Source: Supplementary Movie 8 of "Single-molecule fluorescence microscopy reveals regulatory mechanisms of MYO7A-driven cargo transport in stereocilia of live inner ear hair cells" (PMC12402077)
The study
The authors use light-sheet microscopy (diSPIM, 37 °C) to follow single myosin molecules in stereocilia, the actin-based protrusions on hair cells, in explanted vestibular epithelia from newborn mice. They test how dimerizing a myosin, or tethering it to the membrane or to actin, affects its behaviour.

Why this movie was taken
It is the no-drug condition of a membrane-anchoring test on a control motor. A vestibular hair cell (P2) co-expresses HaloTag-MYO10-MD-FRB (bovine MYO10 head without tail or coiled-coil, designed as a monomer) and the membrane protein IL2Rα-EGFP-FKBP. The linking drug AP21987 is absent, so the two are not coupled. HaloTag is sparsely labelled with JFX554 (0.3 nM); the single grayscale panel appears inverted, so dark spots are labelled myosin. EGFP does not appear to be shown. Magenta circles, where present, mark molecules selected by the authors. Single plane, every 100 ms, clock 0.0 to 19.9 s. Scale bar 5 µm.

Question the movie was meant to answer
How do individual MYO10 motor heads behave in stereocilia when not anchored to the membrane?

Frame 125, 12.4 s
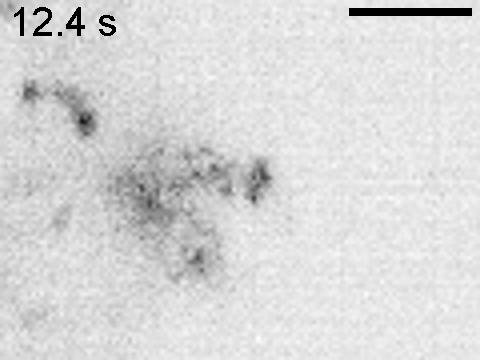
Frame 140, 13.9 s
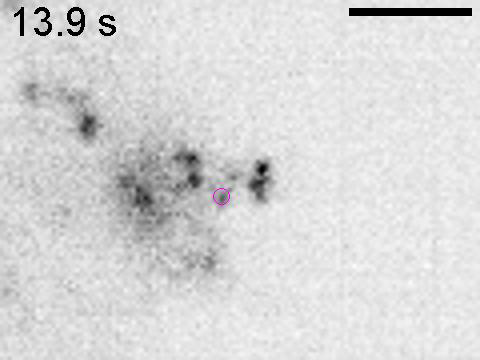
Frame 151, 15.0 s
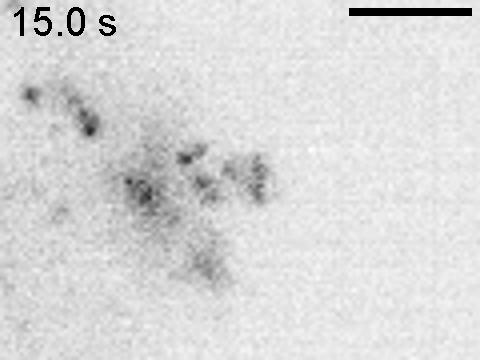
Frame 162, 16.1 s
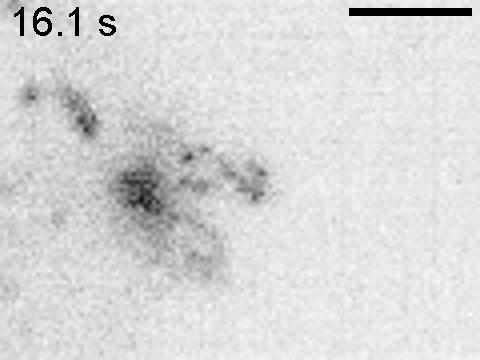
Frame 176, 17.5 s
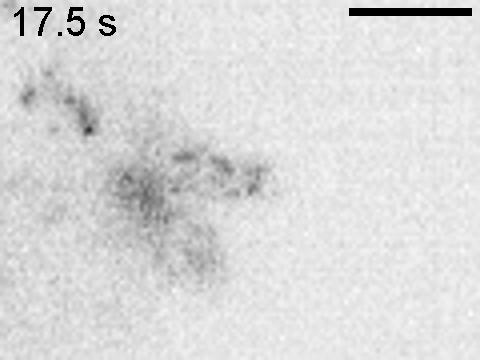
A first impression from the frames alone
Heads designed as monomers make short tipward runs without membrane anchoring. Frames: one marked molecule advances about 1.1 µm from 12.7 to 13.5 s at 1.4 to 1.5 µm/s. A second advances about 0.7 µm from 13.9 to 14.6 s with a pause, then stalls. Established: a strictly monomeric head should detach between strokes, and full-length MYO10 in filopodia moves at about 1.4 µm/s (notes, PMC5077179). Inference: a transient pair of heads, a weak second attachment through the membrane or tags, confinement between filament and membrane that favours rebinding, or selection of rare diffusive paths from many. The first track merges with tip label and the second becomes faint, so identity is uncertain.

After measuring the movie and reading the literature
Two marked myosin-10 heads move tipward unanchored
In one live hair cell, two author-circled single-headed myosin-10 spots move toward the tip without a membrane anchor, as the authors already report, but an unselected count in the same movie (15 tipward, 9 baseward) does not differ from chance, so motor-driven walking is not shown by this movie.

The deciding tests, an unselected tip-versus-base tally over many movies and an inactive head, cannot be run here, and the one tally that could be run, in one movie, gave no significant tipward bias.

A myosin head on its own should let go of actin after each stroke, so one-way runs by heads built as monomers would need explaining. The first reader pointed to two circled molecules in the no-anchor condition.

The first is there. The circles advance 1.11 µm in 0.8 s, 1.43 µm/s. About 0.6 µm is clearly resolved before the spot merges with the tip label, and unprompted tracking recovers that part. The second is weaker: about 0.3 µm is clear in frames 140-143, then the spot fades while the circle goes on to 0.74 µm. Drift is too small to matter.

Whether the motor drives them is untested. Tracking without selection gave 15 tipward and 9 baseward runs with loose linking and 5 and 2 with tighter linking, both within what shuffled frames give. A line scan found no tipward excess. Against this, a lower threshold leaned tipward (9 to 2), without a shuffle test, and faint injected runs are mostly missed (5 of 40), so a rare directed class could hide.

The paper already holds the observation. Its legend states it, Fig. 4e shows this first molecule, and Supplementary Figs 4 and 5 plot frequency, speed (1.80 and 1.78 µm/s) and run length. Its rule keeps trajectories in one direction for more than three frames and drops back-and-forth ones; a reviewer asked for a directional metric and it was deferred.

Simulated diffusion passed through a similar rule returns 1.88 +/- 0.45 µm/s, near the published speed, but runs of 1.1 µm against 1.6 to 1.9 µm, and a large fall in frequency on slowing that the paper does not find. Selection can produce the speed, not all of the data. A leaky membrane tether is unlikely, because uncoupled heads without that anchor are as fast.

In filopodia, myosin 10 lacking its coiled coil, but with a membrane-binding tail, moves tipward at 1.4 µm/s, and the same paper warns that short Brownian tracks look directed by chance.

I conclude that these two runs are what the paper reports. A rare motor contribution is slightly more likely than pure selection (about 50 to 40); the cause is not decided here.

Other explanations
(a) Selected stretches of confined diffusion, no motor needed: about 40%. For: counts not different from shuffled frames; a similar rule applied to simulated D = 0.2 µm²/s gives 1.88 +/- 0.45 µm/s. Against: simulated runs too short; frequency should fall about 10- to 30-fold between D = 0.2 and 0.04, whereas the paper finds no significant change on anchoring. Untested: equal baseward runs in the authors' data.
(b) Transient head pairs or oligomers: a mechanism within the best explanation, not testable here; sparse labelling cannot count heads.
(c) Residual FRB/FKBP tether to IL2Ra: under 10%. Drug-coupled molecules are slower (0.70 µm/s), and uncoupled heads in the harmonin experiment, with no IL2Ra, are as fast (1.78 µm/s).
(d) Drift, overlay or repeated frames: excluded for the clean part of molecule 1.
(e) Identity swap between blinking or overlapping molecules: about 10% for frames 128-131, more likely after the merge at frame 132; about half for molecule 2 after frame 143.

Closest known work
PMC12402077 (source, opened): same molecule, same claim; nothing of the observation is left as new. PMC5077179 (opened), nearest other paper: single myosin 10 molecules in HeLa filopodia at 37 °C; M10-Delta2, lacking the coiled coil, goes tipward at 1.4 µm/s between stalls and diffusion, and the paper warns that short Brownian tracks can look directed by chance. Differs: keeps the membrane-binding tail; filopodia, not stereocilia. Left as new after both: only an untested application of that warning to the stereocilia speeds. PMC10790087 (opened): coiled-coil point mutant of full-length MYO10 is less tip-localized, so dimerization matters there. PMC5346999 (opened): dimerized full-length MYO10 at 0.32 µm/s, 24 °C; not monomeric. The source paper's ref. 52 (origin of the MYO10-MD construct) was not returned by my searches and not opened.

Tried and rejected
Drift or spliced frames: rejected. A baseward diagonal in the kymogram at about 15.8-16.4 s: maxima sit at the window edge then jump from 243 to 235 px, so not a clean counter-example. Tipward excess at 0.4 s lag (9/0): overlapping windows, reversed at 0.8 s (1/4), not used. Low-threshold tipward lean (9/2, 20/10): reported, not tested against shuffling. Tip excess 15/9: inside the shuffled range, 12/11 on reverse linking. Diffusion as a complete account: fails on run length and frequency. Limits: the simulation assumes 4 µm length and 50 nm error; in Movies 9 and 11 (at 10 px, and at 7 px in Movie 9) shuffling raises counts well above the real ones, so it is a weak null there; faint runs are missed.

